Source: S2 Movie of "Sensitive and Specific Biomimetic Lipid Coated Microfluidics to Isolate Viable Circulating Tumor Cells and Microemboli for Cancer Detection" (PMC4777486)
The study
The authors build a microfluidic chip to take circulating tumor cells (CTCs) and their clusters out of whole blood. The inner channel walls carry a supported lipid bilayer, held non-covalently, to which an antibody against the epithelial surface protein EpCAM is attached through NeutrAvidin and biotin. The chip is rinsed with buffer after capture, and the collected cells are meant for counting, culture and genetic tests.

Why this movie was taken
It belongs to the tests of the step that follows capture and rinsing, in which a foam of air and culture medium is injected into the channel. One panel, green fluorescence. The caption calls the cells CTCs; they are probably human colorectal cancer HCT116 cells pre-stained with CellTracker Green, as in the paper's spiking tests, but this is not stated for this movie. Air bubbles are injected. White circles labelled "CTC No.1" to "No.3" are added annotations. Scale bar 100 µm; no clock is printed and the frame interval and flow rate are not given.

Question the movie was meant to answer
How do cells held on the coated channel surface respond when air bubbles are passed through the channel?

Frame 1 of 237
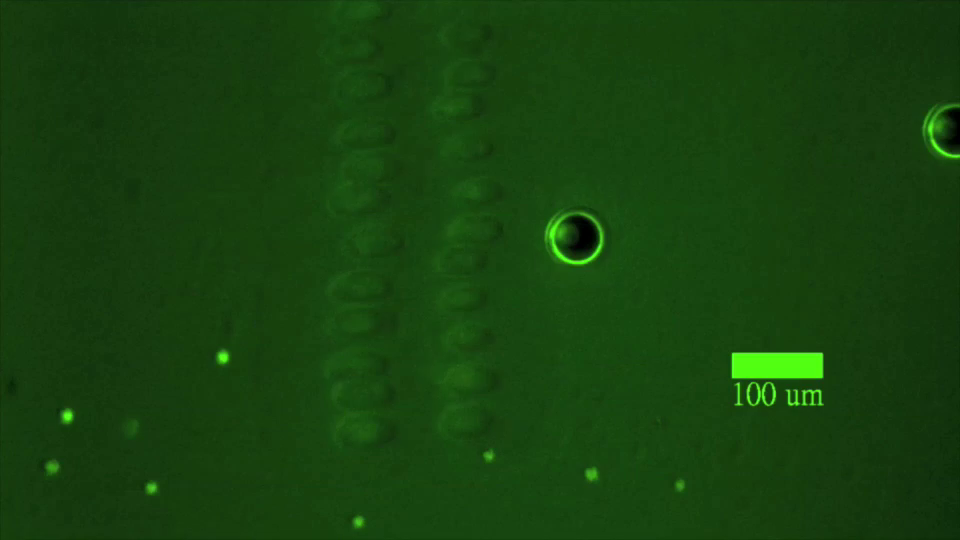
The cells are held on the channel floor by many weak, reversible bonds: EpCAM in each cell's membrane binds antibody linked through biotin and NeutrAvidin to a fluid lipid bilayer. In such bilayers, lipids and tethered proteins can generally diffuse sideways, so antibody can gather beneath a cell and strengthen its grip, while the bilayer itself rests on the wall without covalent bonds. The weak point could therefore be the antibody–EpCAM bond, the bilayer's hold on the wall or the lipid anchors. The foam tests this hold: a passing air–liquid interface can pull on a cell by surface tension, and also sweep away lipid, much more strongly than buffer flow does.

At this moment about eight brightly stained cells and one dim one lie scattered as singles. They are compact and round, roughly 10–15 µm across, with no visible spreading, which fits recently captured cells held by antibody rather than by mature integrin adhesions. Their retained dye, probably CellTracker, suggests intact membranes but does not prove viability. Two air bubbles about 60 µm wide, dark inside with bright refracting rims, are already in the channel, but neither touches a cell. The faint ovals in two rows are probably out-of-focus or motion-blurred bubbles, or chip structures. One still frame cannot show which cells are truly bound.

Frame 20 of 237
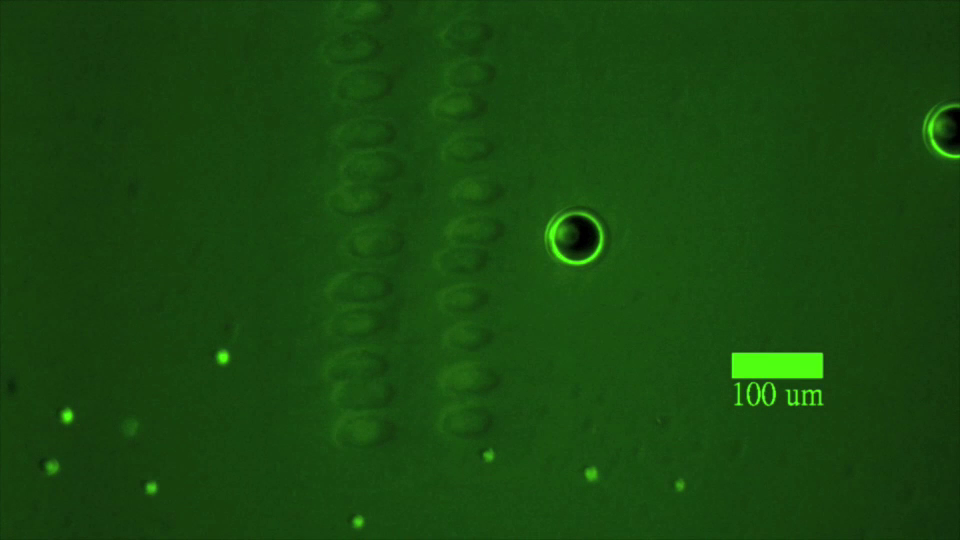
The cells have not yet been challenged. Every stained cell keeps its place and its round outline, but both air bubbles also stay where they were, so the liquid is probably at rest or barely moving, or the bubbles are pinned to a wall. In still liquid, a cell that has merely settled would look the same as one held by EpCAM–antibody bonds, because a body this large hardly diffuses. The stillness is therefore a baseline rather than evidence of firm binding. It does show that the cells are not crawling or visibly spreading, though the real time elapsed is unknown.

The dim cell also stays in place. It may carry less dye, or lie out of focus, perhaps on the opposite wall, since the inner walls are coated.

The two rows of ovals remain fixed too, so motion-blurred bubbles, suggested earlier, are ruled out; chip structures are now the likelier reading.

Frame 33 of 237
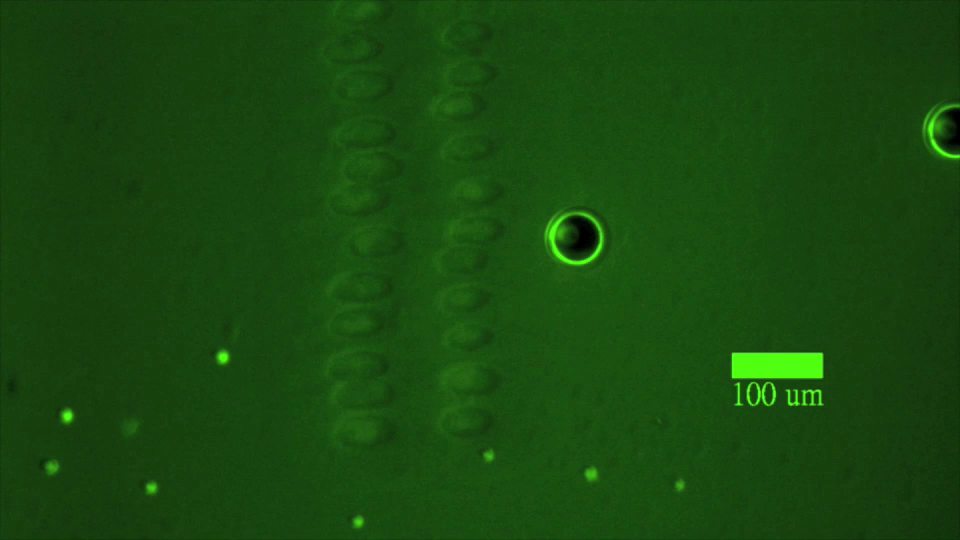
The cells are still in their unchallenged resting state: all the brightly stained ones and the dim one keep their positions, round outlines and approximate brightness, and the two air bubbles have neither moved nor changed size. No air–liquid interface has reached a cell, so neither the EpCAM–antibody bonds nor the bilayer beneath them has been tested by a bubble.

The steady dye signal gives no sign of a cell bursting or leaking, although it cannot show whether the cells are metabolically healthy. Antibody could still be gathering under each cell by sideways diffusion in the bilayer, but the antibody and lipids are unlabelled, so any such strengthening of the grip would be invisible here. The longer baseline means that a sudden displacement when bubbles arrive could be attributed to the foam or the flow carrying it, rather than to slow drift or crawling.

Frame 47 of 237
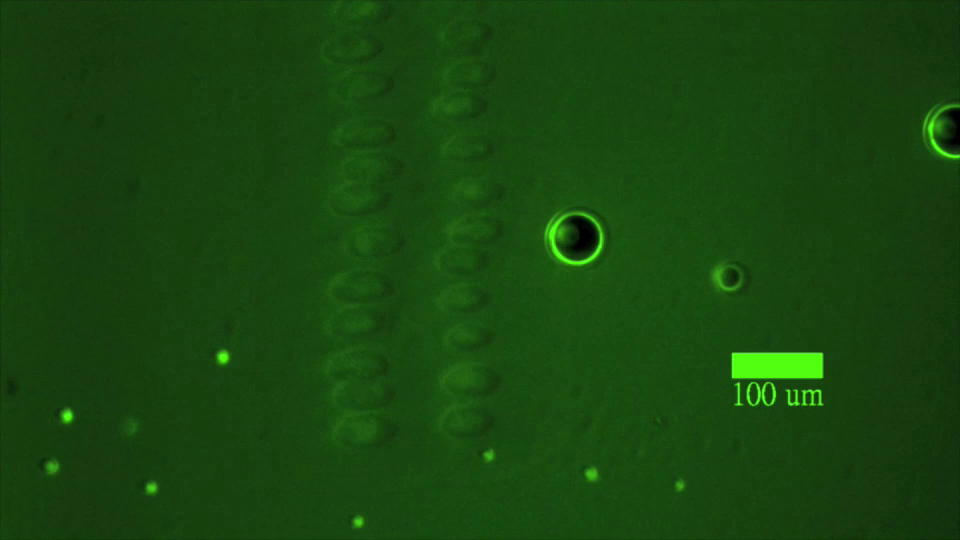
The cells still hold their places, but the foam has begun to reach this part of the channel. A third bubble, roughly 30 µm wide, appears within about two frames and then almost stops, shifting only about 10 µm as its rim sharpens. A brief pulse of liquid probably carried it in, after which it moved toward the plane of focus. Growth from dissolved gas is less likely, because it appears near full size.

If a pulse did pass, the two larger bubbles were probably pinned to a wall, and the cells withstood its drag without visible slipping. That would hint at real EpCAM–antibody attachment, but weakly, since the local flow is unknown and drag is small close to a wall.

The new bubble remains more than 200 µm from the nearest stained cell. No air–liquid interface has yet pulled on a cell or on the lipid beneath it, and the cells' round shape and retained dye are unchanged.

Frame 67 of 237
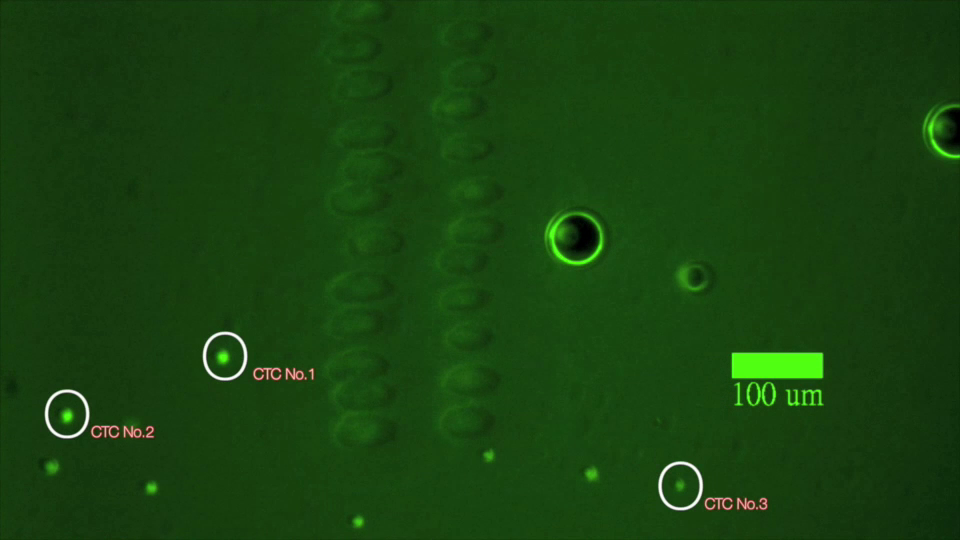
The cells stay bound or settled in place while liquid probably creeps past them. The small bubble, which had nearly stopped, drifts about 40 µm toward the two rows of ovals and blurs as it leaves focus. The two larger bubbles do not move at all, which strengthens the reading that they are pinned to a wall and so are poor gauges of flow.

If the drift reports local flow, its drag on the cells is tiny: none of them, including the newly marked No. 1 to No. 3, slips or rolls measurably. A few EpCAM–antibody bonds could resist this easily, and even loosely settled cells might, so the strength of the grip is still unknown. No. 3 has carried less visible dye than No. 1 and No. 2 from the start, and its brightness and round outline are unchanged, so there is no sign of leakage. The bubble remains more than 200 µm from any stained cell, so no air–liquid interface has yet pulled on a cell or its underlying bilayer.

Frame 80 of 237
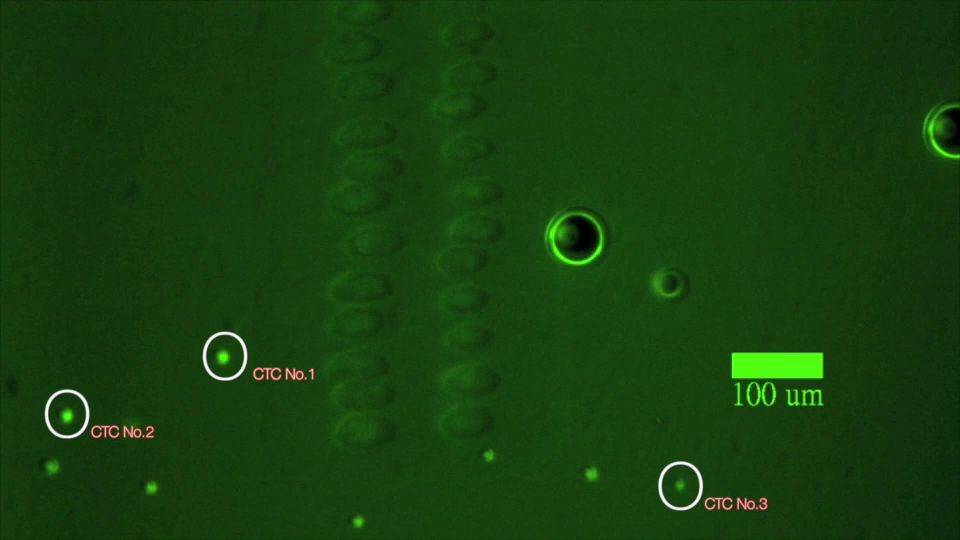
The cells still hold their places on the antibody-coated bilayer while the liquid around them probably keeps creeping slowly and steadily. The small bubble advances about 25–30 µm further toward the rows of ovals. It appears to move in two short steps only because each exposure is shown for about seven video frames; from one exposure to the next it goes about 13 µm, the same pace as before. The two larger bubbles remain where they were, so they are probably still pinned.

No. 1 to No. 3 and the unmarked cells neither slip nor round differently, and their dye signal is unchanged. If the bubble follows local flow, a slow, continuous drag loads the EpCAM–antibody bonds only slightly, so the test remains weak. The bubble is still roughly 200 µm from the nearest stained cell, so surface tension has not yet acted on any cell or its underlying lipid.

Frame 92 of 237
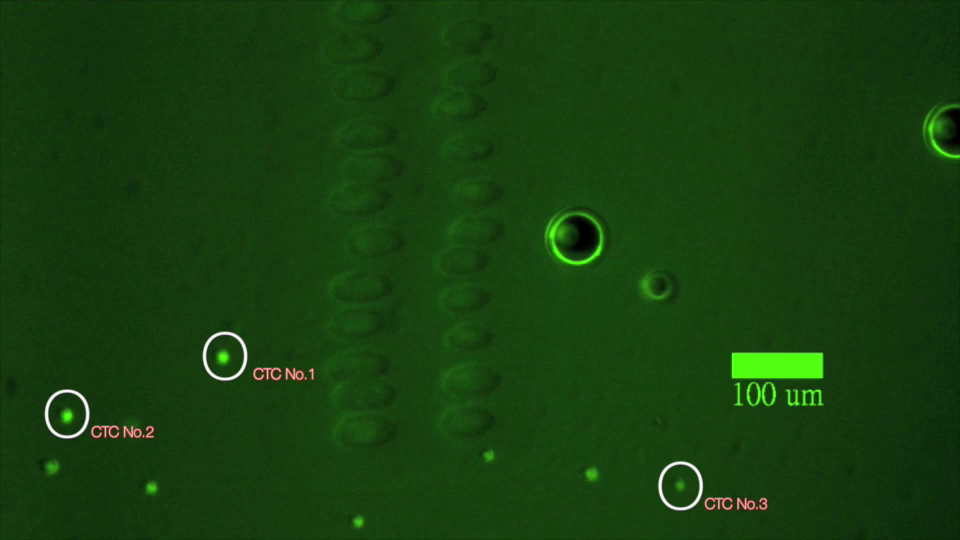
The cells keep their hold, or at least their resting places, under what is still a very gentle load. No. 1 to No. 3 and the unmarked cells show no slip, rolling, change of shape or loss of dye signal.

The small bubble moves about 13 µm closer to the rows of ovals between the two exposures in this interval, matching its previous pace. Such a regular advance fits a slow, steady drift of the liquid better than sticking and slipping along a wall.

Drag this slight asks little of the EpCAM–antibody bonds. The bubble remains more than 200 µm from the nearest stained cell, so neither those bonds nor the bilayer has yet met an air–liquid interface.

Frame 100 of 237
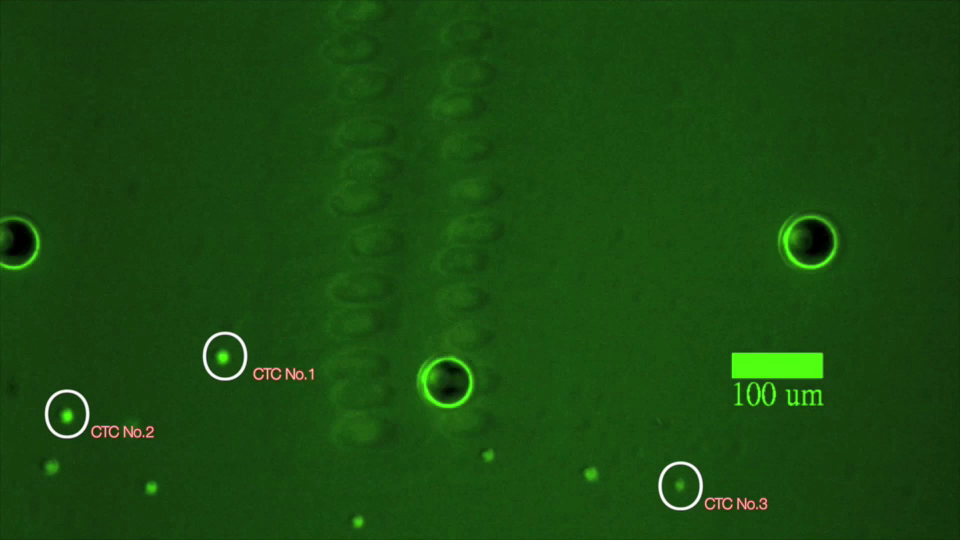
The cells now hold their places through what is probably the first strong surge of foam. The small bubble smears and then disappears, and by the current frame the two large bubbles have left their old places, while three about 60 µm wide lie elsewhere. These could be the old ones displaced plus a new arrival, or all new. The large bubbles were therefore not permanently pinned, as I had suggested.

No. 1 to No. 3 and the unmarked cells neither shift nor lose their round outlines. Unless the jump is an edit, this resistance makes EpCAM–antibody attachment more convincing than before, and suggests that drag alone did not tear away the bilayer beneath them. The nearest bubble rim is still roughly 50–60 µm from a cell. No contact is visible, though one could have passed unseen between exposures, so the pull of an air–liquid interface remains undemonstrated.

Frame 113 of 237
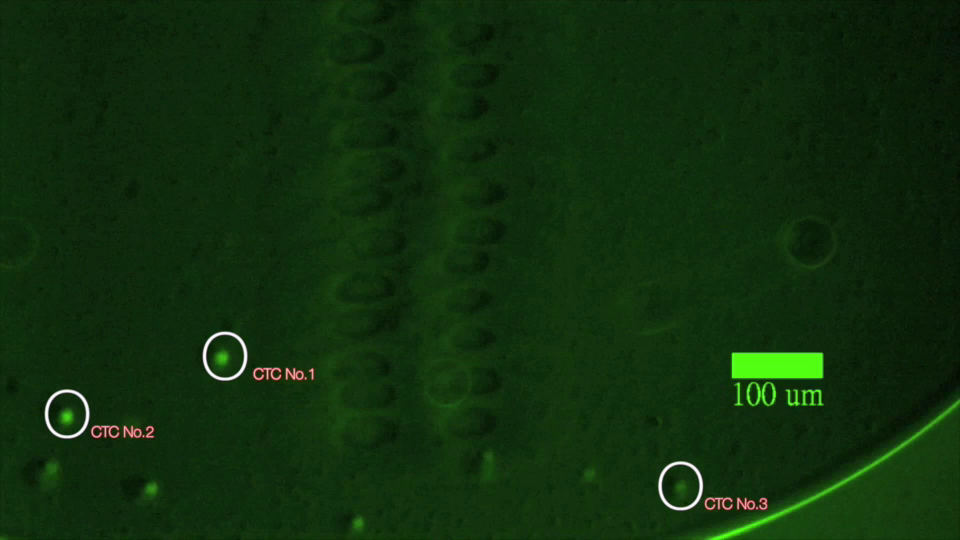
The cells have now met the air–liquid interface. A bubble many times wider than the earlier ones arrives abruptly, and its curved front now lies beyond No. 3. The darker side is probably air that has displaced fluorescent liquid, so the stained cells would lie beneath the bubble, perhaps in a thin residual film.

The front could pull on each cell by surface tension and shear or peel the lipid beneath it, a far harsher load than the earlier drag. No. 1 and No. 2 nevertheless remain in place. No. 3 and an unmarked neighbour dim, while several other unmarked cells look smeared or shadowed; early displacement or lensing by liquid around them could explain this.

Faint rings at the old bubble positions suggest blended exposures, so residual cell images may also be ghosts. The dimming therefore proves neither release nor lysis, and the rim's stillness over these frames probably reflects video repetition. Any release could come from broken EpCAM–antibody bonds or lifted bilayer.

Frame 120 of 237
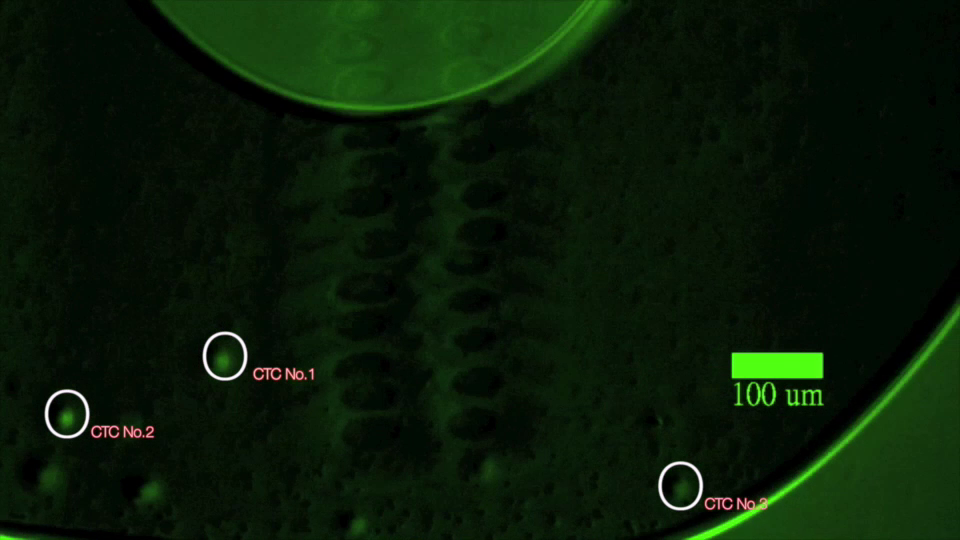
The cells are now inside a passing bubble, and all but one of the bright ones keep their places while air replaces the liquid over them. The dark area is bounded by liquid beyond No. 3 and by a separate rounded liquid front across the ovals. The margin beyond No. 3 steps inward twice, to about 60 µm away, so a second interface may soon cross this cell.

No. 1 to No. 3 stay but dim and blur, each with a dark shadow on one side; two unmarked cells near No. 2 have the largest shadows. These are probably menisci of residual liquid held around the cells, which could press on them and pull at their edges, straining EpCAM–antibody bonds and the bilayer below. Several cells now appear 2–11 µm displaced, all roughly the same way, by a real tug or by refraction in those menisci.

One unmarked cell between the ovals and No. 3 is gone. It was brighter than No. 3, which can still be made out, so the darker field alone does not hide it; it was probably released as air arrived, though the departure was not seen and lysis is not excluded. For the others, dimming is as likely optical as dye loss.

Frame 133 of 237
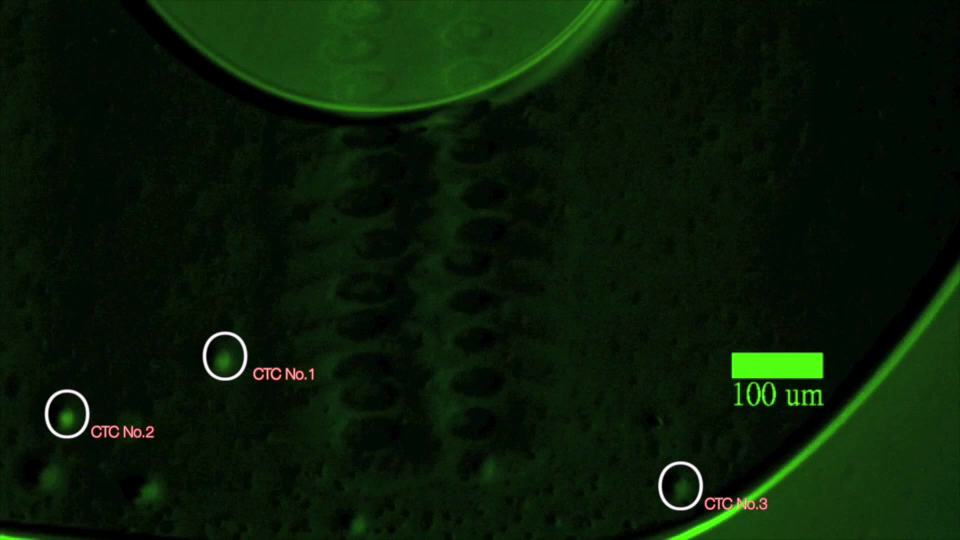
The cells continue to hold inside the bubble while its trailing or side margin closes in on No. 3. That margin advances in one step of about 20 µm, leaving its rim roughly 50 µm from the cell, while the liquid front across the ovals barely moves. The step is small, so it adds little drag; the real test will come if the interface crosses No. 3.

No. 1 to No. 3 stay put and dim no further, which favours an optical cause over progressive dye leakage. The two halo-bearing cells near No. 2 also remain in place with their halos unchanged, so any menisci around them are not visibly dragging them.

Supported bilayers usually break up or peel when exposed directly to air. The cells' persistence therefore suggests either that a thin wet film still protects the lipid, or that the cells are pressed to the wall by residual liquid even if some lipid has lifted. In the second case, returning liquid could float them off.

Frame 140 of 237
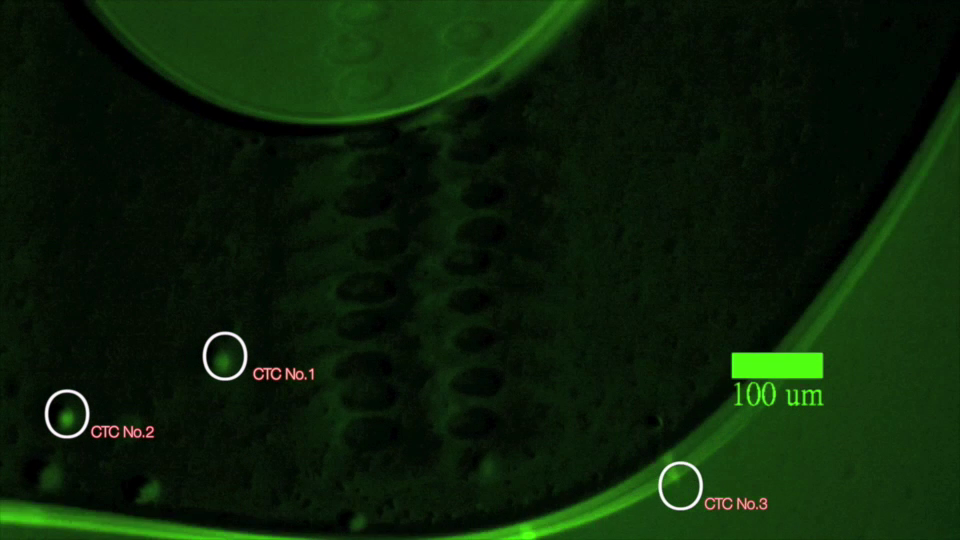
No. 3 is now being crossed by the bubble's trailing margin, and it is the first of the marked cells to show signs of losing its hold. Liquid returns in two steps, an early one and a larger one at the end, which carries the rim over the cell. A bright spot now sits on that rim, roughly 10–15 µm from No. 3's former place and in the direction the rim is moving, and no distinct cell remains where it was. Probably the air–liquid interface has caught the cell and is pulling it along by surface tension, although rim lensing or blended exposures could mimic so small a shift in one frame.

A second bright spot on the rim may be another caught cell. No. 1, No. 2 and the halo-bearing cells, still inside the air, stay put. Their persistence suggests that the moving edge matters more than sitting under air. Whether EpCAM–antibody bonds broke or the lipid beneath peeled off with the cell cannot be seen.

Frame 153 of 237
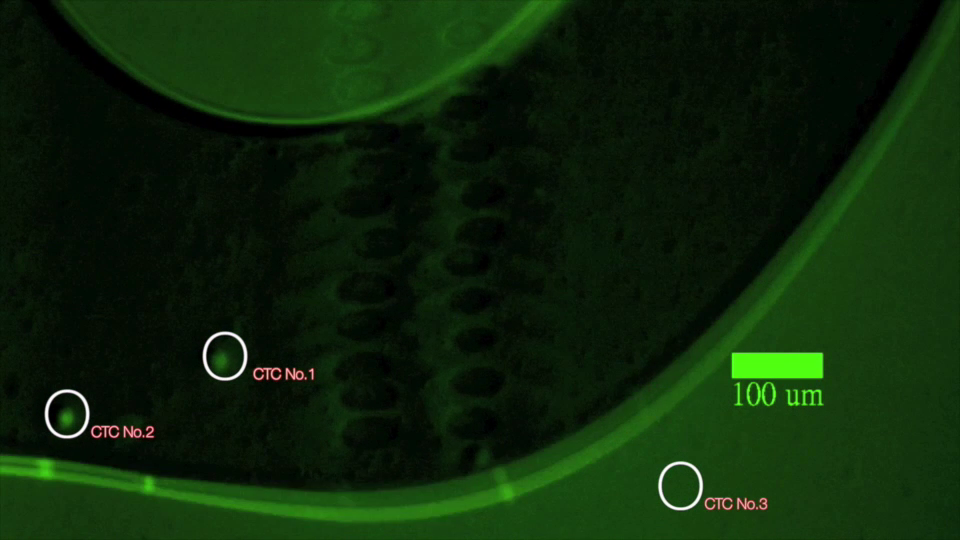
No. 3 has now almost certainly been released from the capture surface by the returning air–liquid interface. In a single step the rim sweeps roughly 60–70 µm past its former site, leaving liquid there but no cell. No. 3 was visible in liquid earlier, so shadowing by air no longer explains its absence, though masking by bright liquid or lysis is not excluded. No spot on the rim can be matched to it with confidence, so its destination is unknown. An unmarked cell between No. 3 and the two halo-bearing cells, held until now under air, is lost in the same sweep.

The two halo-bearing cells near No. 2 are probably being caught next: bright spots now lie on the rim almost exactly where they sat. A third rim spot could be the second one noted earlier, carried inward. Close to it, an unmarked cell at the end of the ovals, still just ahead of the rim, appears shifted about 13 µm the way the rim is moving, so it may already be yielding.

No. 1 and No. 2, still under air with the rim about 50 µm from No. 2, remain in place. Loss at the moving edge supports surface tension as the stripping force, but the film is too coarse to exclude drag from the liquid behind it, and cannot show whether bilayer left with the cell.

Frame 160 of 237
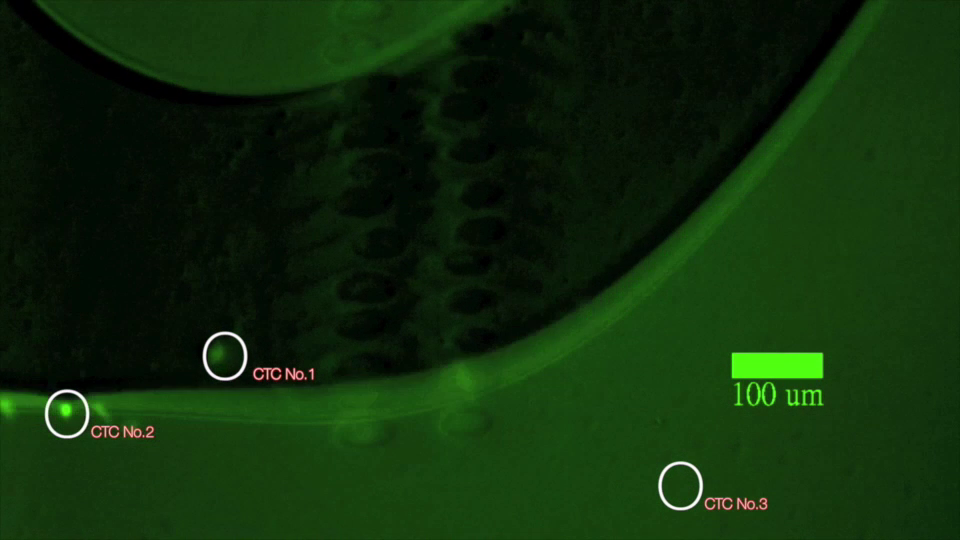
The returning air–liquid interface is now collecting cells and carrying them. The three bright spots on the rim travel with it through two steps, at the start and end of the interval, about 40–55 and then 45–75 µm, and leave clear liquid where they had been. That strengthens the reading that the two halo-bearing cells were caught. The unmarked cell at the end of the ovals has also been crossed and is gone from its site; it may now be part of the third spot. Because the spots ride on the rim instead of trailing in the liquid, surface tension explains their transport better than drag. They remain compact and bright, which argues against wholesale lysis.

No. 2 is the next cell met: the rim reaches it, and it brightens and shifts roughly 10 µm in the rim's direction, probably as its hold fails, though lensing could contribute. Its recovered brightness supports an optical cause for its earlier dimming. No. 1, still under air about 35 µm ahead of the rim, also appears to slip roughly 10 µm the same way. Residual liquid being drawn along ahead of the edge could be moving it, or only bending its image.

The ovals reappear unmoved in the returned liquid, as fixed chip structures should. Whether EpCAM–antibody bonds broke or lipid lifted off with the cells remains unseen.

